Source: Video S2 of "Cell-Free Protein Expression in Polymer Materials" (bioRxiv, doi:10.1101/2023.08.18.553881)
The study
The authors mix freeze-dried cell-free protein synthesis powder (E. coli lysate plus T7 RNA polymerase, energy sources, amino acids and DNA; no living cells) into plastics, then add water and test whether the DNA-encoded functions work.

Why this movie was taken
It is the sfGFP-DNA film in a set that also has films with no DNA, mRuby DNA, or both. Powder containing an sfGFP plasmid was crushed into PLGA dissolved in acetone, and a 10 µL drop was dried on a glass-bottomed chamber slide. Water (200 µL) was added and the whole film was imaged at 37°C on an inverted widefield microscope (10x), as stitched tiles. Merged channels: DIC (grey), green (sfGFP; "suGFP" in the label) and red (mRuby channel; "AF568" in the label; this film has no mRuby DNA). One frame per hour, 25 frames; the printed clock runs from about 4 min to 24 h 4 min. Scale bar 500 µm.

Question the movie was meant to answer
Does the film's appearance or its green or red signal change after water is added, and if so, when and where?

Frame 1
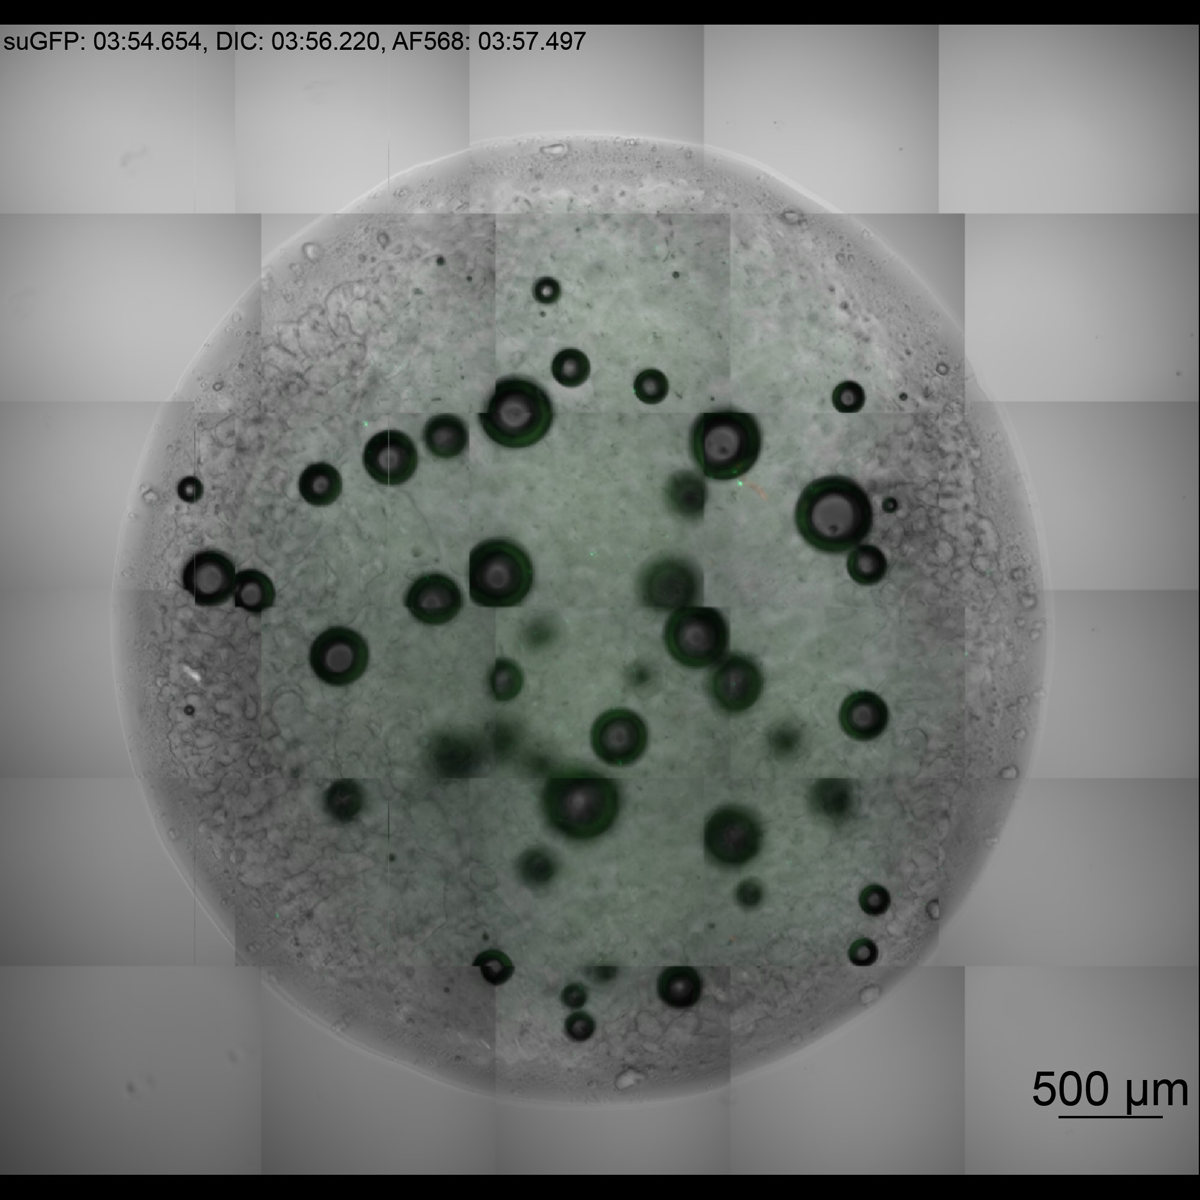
This system has no living cells: it is E. coli's gene-expression machinery, freeze-dried and trapped in a PLGA film about 4.5 mm across. Drying halts the chemistry without necessarily destroying the machinery. When water penetrates the plastic and dissolves the powder, T7 RNA polymerase should transcribe the sfGFP plasmid, and lysate ribosomes should translate the message using the supplied amino acids and energy sources. sfGFP then has to fold and form its chromophore, a step that needs oxygen. The movie tests whether enough machinery survived acetone and embedding, and whether water, substrates and oxygen reach it. With no mRuby DNA, the mRuby channel serves as a background control.

About 4 minutes after the start of the clock, the film is intact, with a sharp edge, a fairly smooth rim and a rougher, convoluted zone inside it. The round, dark-rimmed bodies are probably gas bubbles in or on the film, since they refract light strongly and lie at different focal depths. The sfGFP channel already has a faint, diffuse haze over the centre, and the merged image suggests a weaker mRuby-channel haze beneath it, besides one small fibre-like streak. Broad emission across two channels this early fits autofluorescence from lysate (flavins, for example) or polymer, not new protein. The companion film without DNA starts with much the same haze, so this frame sets the background.

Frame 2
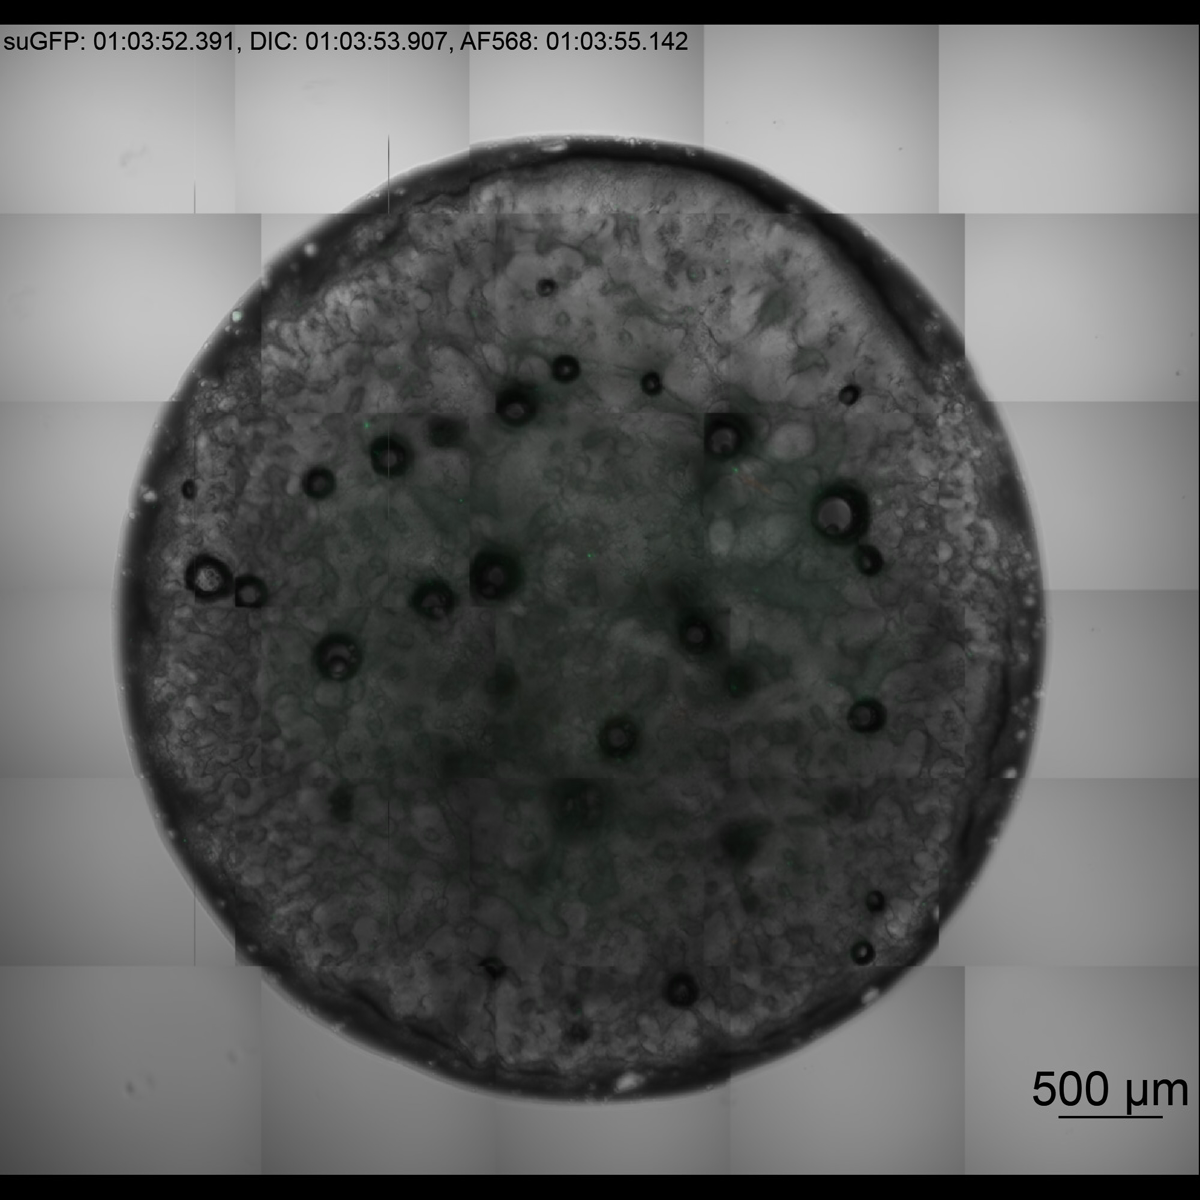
Water has now probably invaded the film and reorganised the plastic, but sfGFP has not detectably accumulated after an hour. The film scatters much more light: its interior has darkened, rounded pockets separated by dark seams have spread through it, and the once-faint margin is a thick, dark band. The footprint is almost unchanged, so any swelling was probably upward, steepening the edge. Salts and other solutes in the powder probably draw water in osmotically, opening pockets in PLGA softened by water at 37°C; water displacing leftover acetone could also make the polymer separate and turn cloudy. The film without DNA turns cloudy and pocketed in the same hour, so this change belongs to the plastic and powder and needs no gene expression.

Many bubbles look smaller and several have faded from view, which fits gas dissolving or escaping, though the cloudier film also hides them.

The central haze has weakened in both fluorescence channels, supporting background rather than new protein, and it weakens in the no-DNA film too. Lysate fluorophores may be leaching out, or the film may be blocking light, which could also mask weak synthesis. The mRuby channel is left with little beyond the fixed streak.

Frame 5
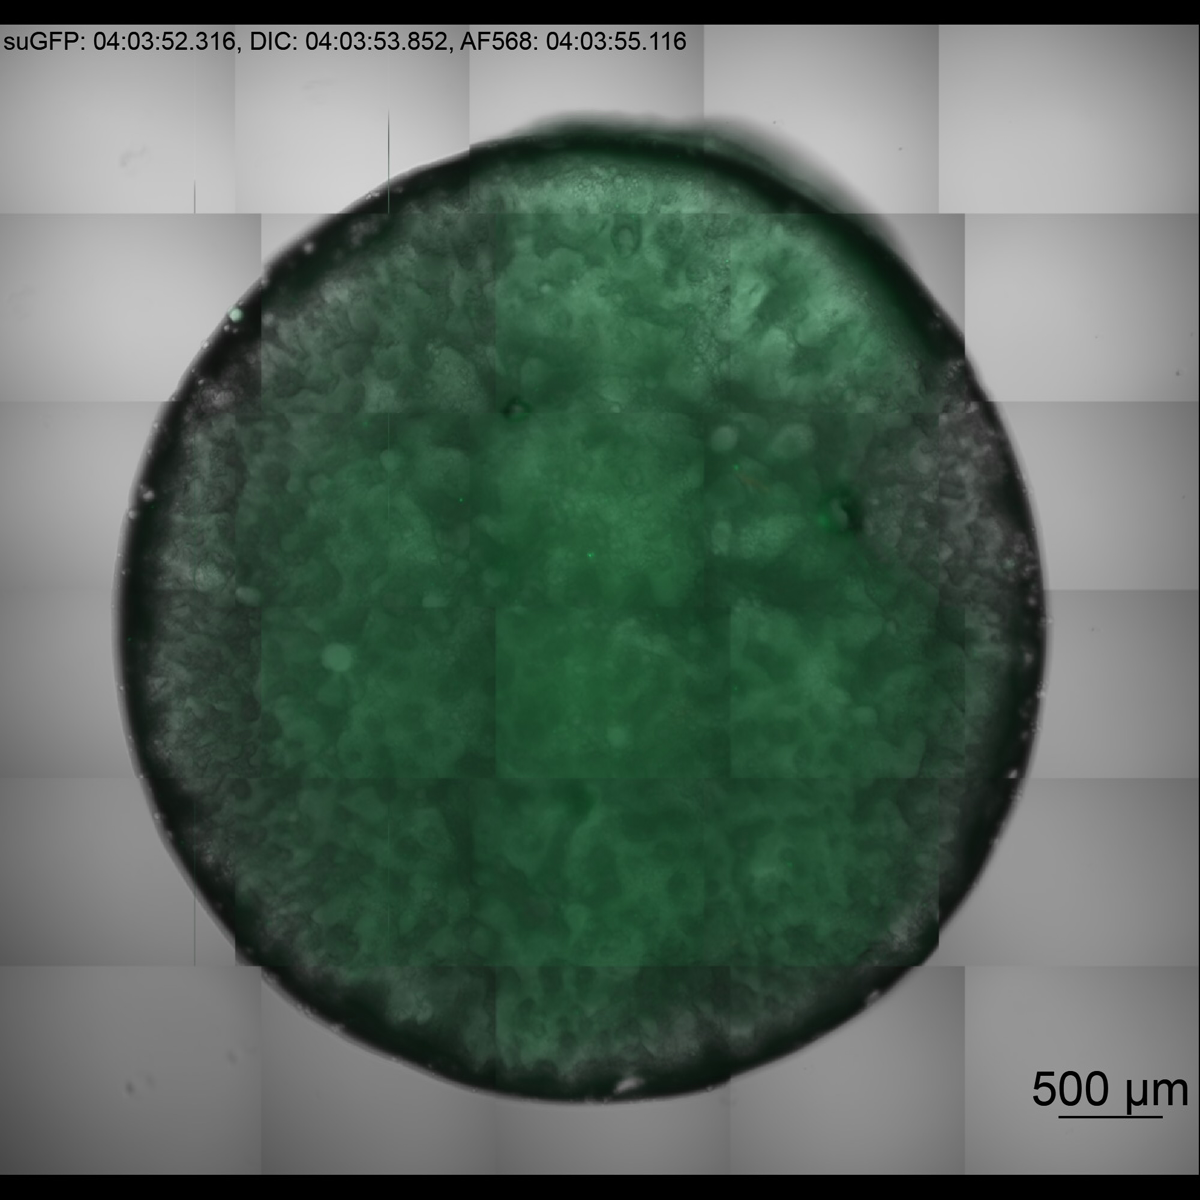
The rehydrated machinery is now very probably making sfGFP: the signal is faint at 2 h, unmistakable at 3 h and much stronger at 4 h, with the largest step so far in the last hour. New, folded and oxidised protein explains this better than background, which had fallen by 1 h. The companion film without DNA supports that reading: it stays near its low 1 h level, and at 4 h this film's interior is about five times brighter. The mRuby channel still shows little beyond its streak. In open-tube E. coli reactions a GFP reporter starts up within 30 to 60 minutes (PMC6700315), so slow wetting of the powder probably adds to the delay.

sfGFP fills much of the interior but is weaker along parts of the rim, where reactants may leak into the water and dilute; tile-to-tile brightness steps limit finer comparison. No glow builds up in the surrounding water, though escaped protein would be heavily diluted.

Nearly all bubbles have shrunk away, and some left pale, sfGFP-positive rounds, suggesting that reaction fluid replaced the gas. A blurred bulge, first visible at 2 h, has pushed roughly 0.1 mm past one edge, which suggests local swelling above the focal plane.

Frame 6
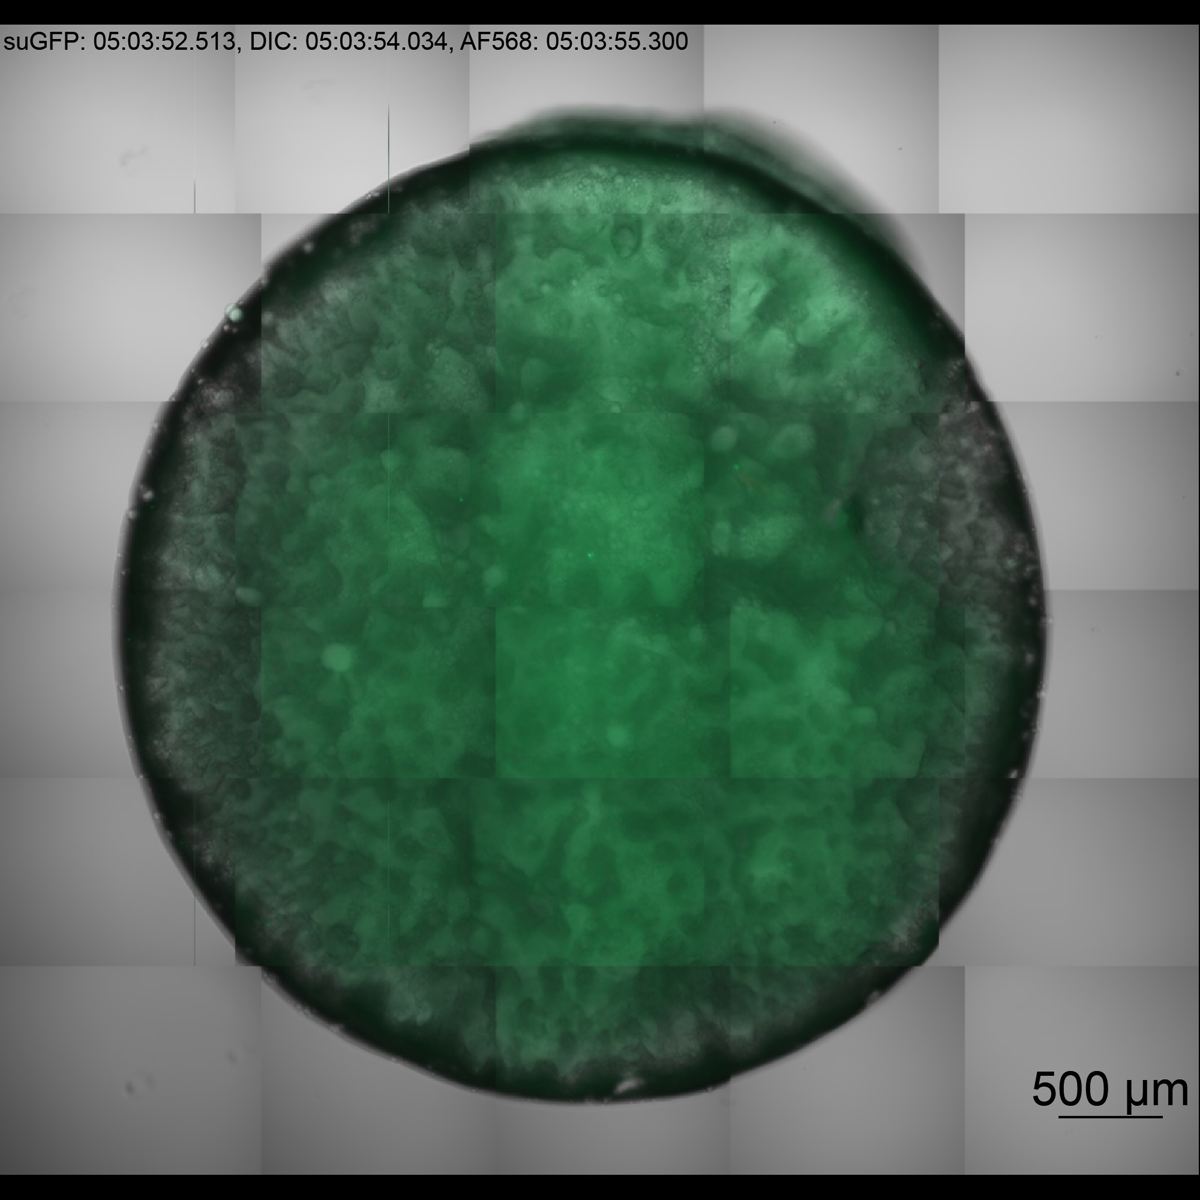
The lysate is very probably still making sfGFP at 5 h. The signal has risen again across the interior, most clearly in the centre, while the mRuby channel keeps only its streak. Pockets and seams have barely moved, so a clearing film is an unlikely cause. sfGFP usually matures within tens of minutes when oxygen is available, so an hour-long rise points mainly to continuing translation, though slow oxygen supply could still delay some chromophores. Energy and substrates have evidently not run out.

The rim remains weak, especially along the two flanks. Leakage could explain this, but so could less powder or stronger light blocking there. The gain in the centre shows that synthesis is not confined to the water-facing edge.

One remaining bubble has given way to a pale, sfGFP-positive round in the same place, supporting replacement of gas by reaction fluid; another has largely collapsed. The edge bulge has grown slightly, so local swelling probably continues.

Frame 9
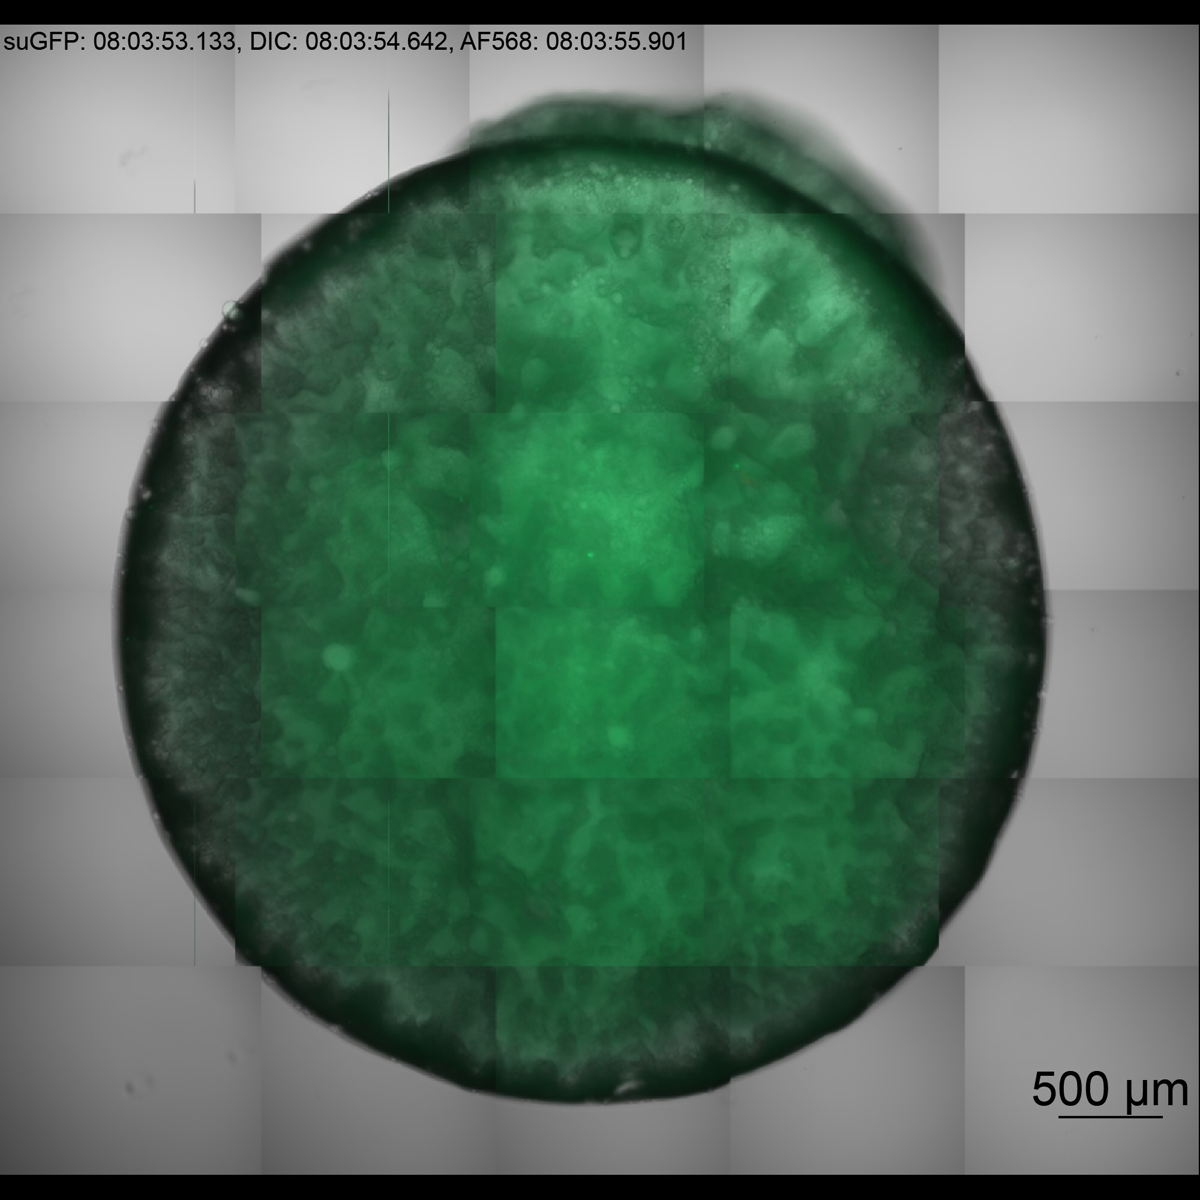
The lysate is probably still adding sfGFP, but net accumulation is slowing: three hours have brought a moderate rise, compared with the sharp step between 3 and 4 h. The centre gains most, while much of the outer interior changes little and the flanks stay weak. Cell-free reactions commonly slow as energy runs down and inorganic phosphate builds up. Here, dilution near the water could stop the outer regions earlier, while the better-enclosed centre keeps its reactants. A thicker centre would also look brighter, so local rates remain uncertain. The mRuby channel still shows only its streak.

The bulge has spread steadily outward past the rim and now carries a clear, blurred sfGFP signal. It probably holds swollen, reaction-containing film above the focal plane, although some of the glow may be scattered from the film beside it. Small rounded pockets have appeared inside the nearby rim, consistent with continued osmotic water uptake. Elsewhere the pockets and seams are stable, and a last dark gap near one flank has disappeared, probably as fluid filled it.

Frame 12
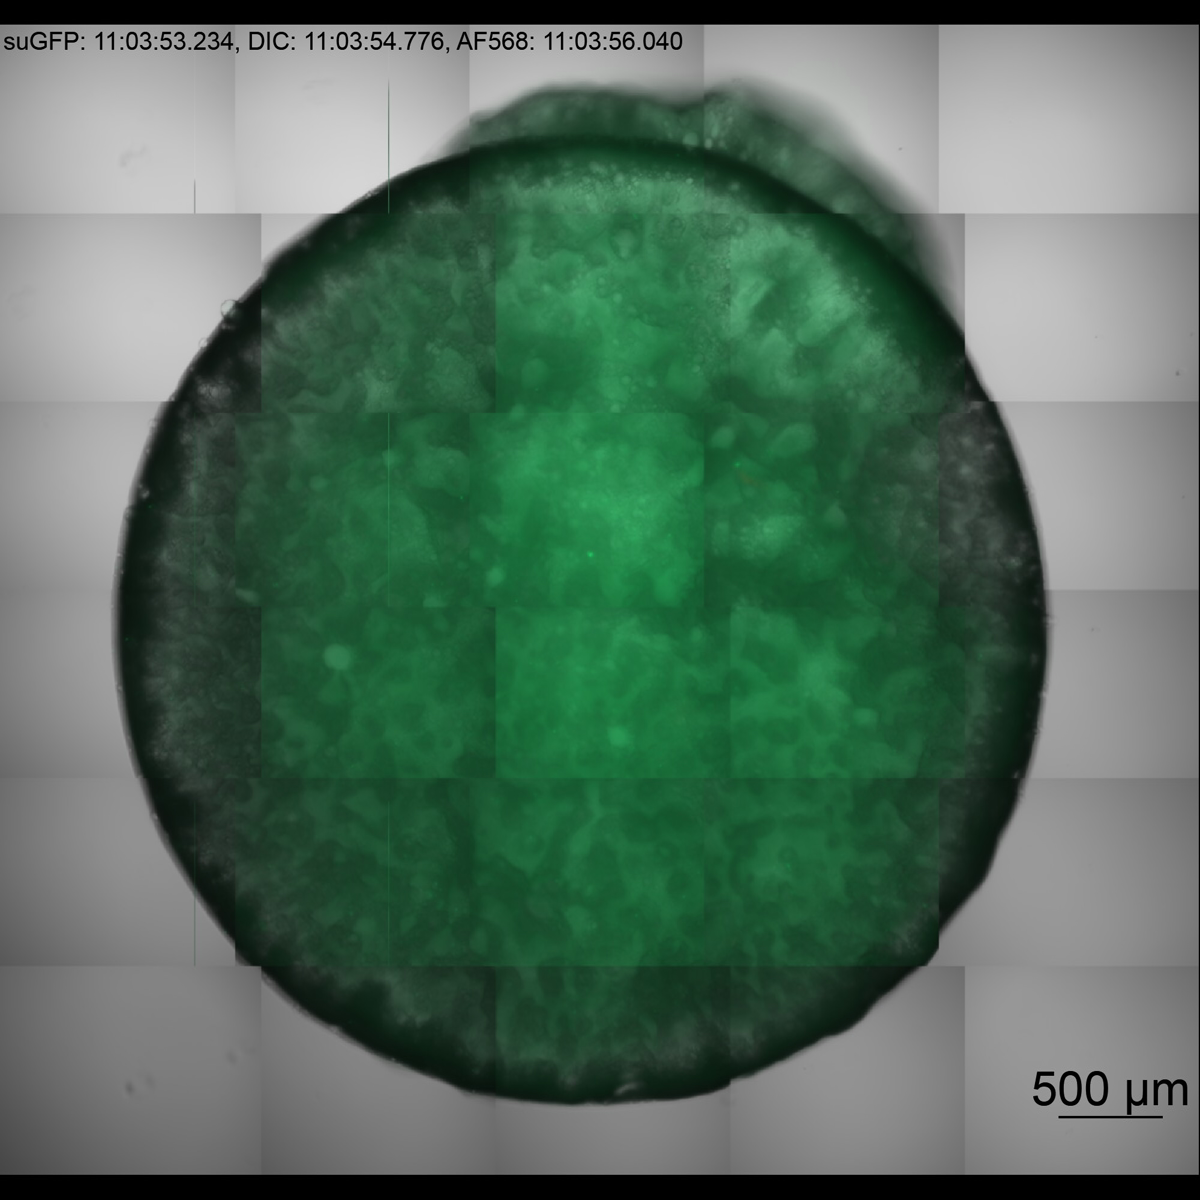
Net sfGFP accumulation has now stopped. The interior signal peaks at about 8 to 9 h and is about 3% below that peak by 11 h, with the clearest losses in the region inside the bulge and along the opposite margin; the centre has barely dimmed and the flanks hold. The lysate has probably run short of energy or accumulated inhibitory by-products, as in other batch cell-free reactions, where expression also levels off after about 6 h (PMC6700315), although slow synthesis could still be offset by losses. sfGFP is a stable protein, so its signal should persist after translation ends. The small decline probably reflects leakage into the water, dilution by swelling or bleaching from the hourly exposures; acid could also dim the chromophore, but this movie cannot test that. The film is also growing more opaque, passing roughly a tenth less light in its outer parts than at 8 h, so some signal may simply be hidden.

The bulge continues to creep outward, by about 60 µm in these three hours and more slowly than before, and small rounded pockets now show within it and along the adjoining rim. Water uptake therefore probably continues after net protein gain has ended, since swelling does not need translation. Elsewhere the pockets and seams hold their positions, and the mRuby channel still shows little beyond its streak.

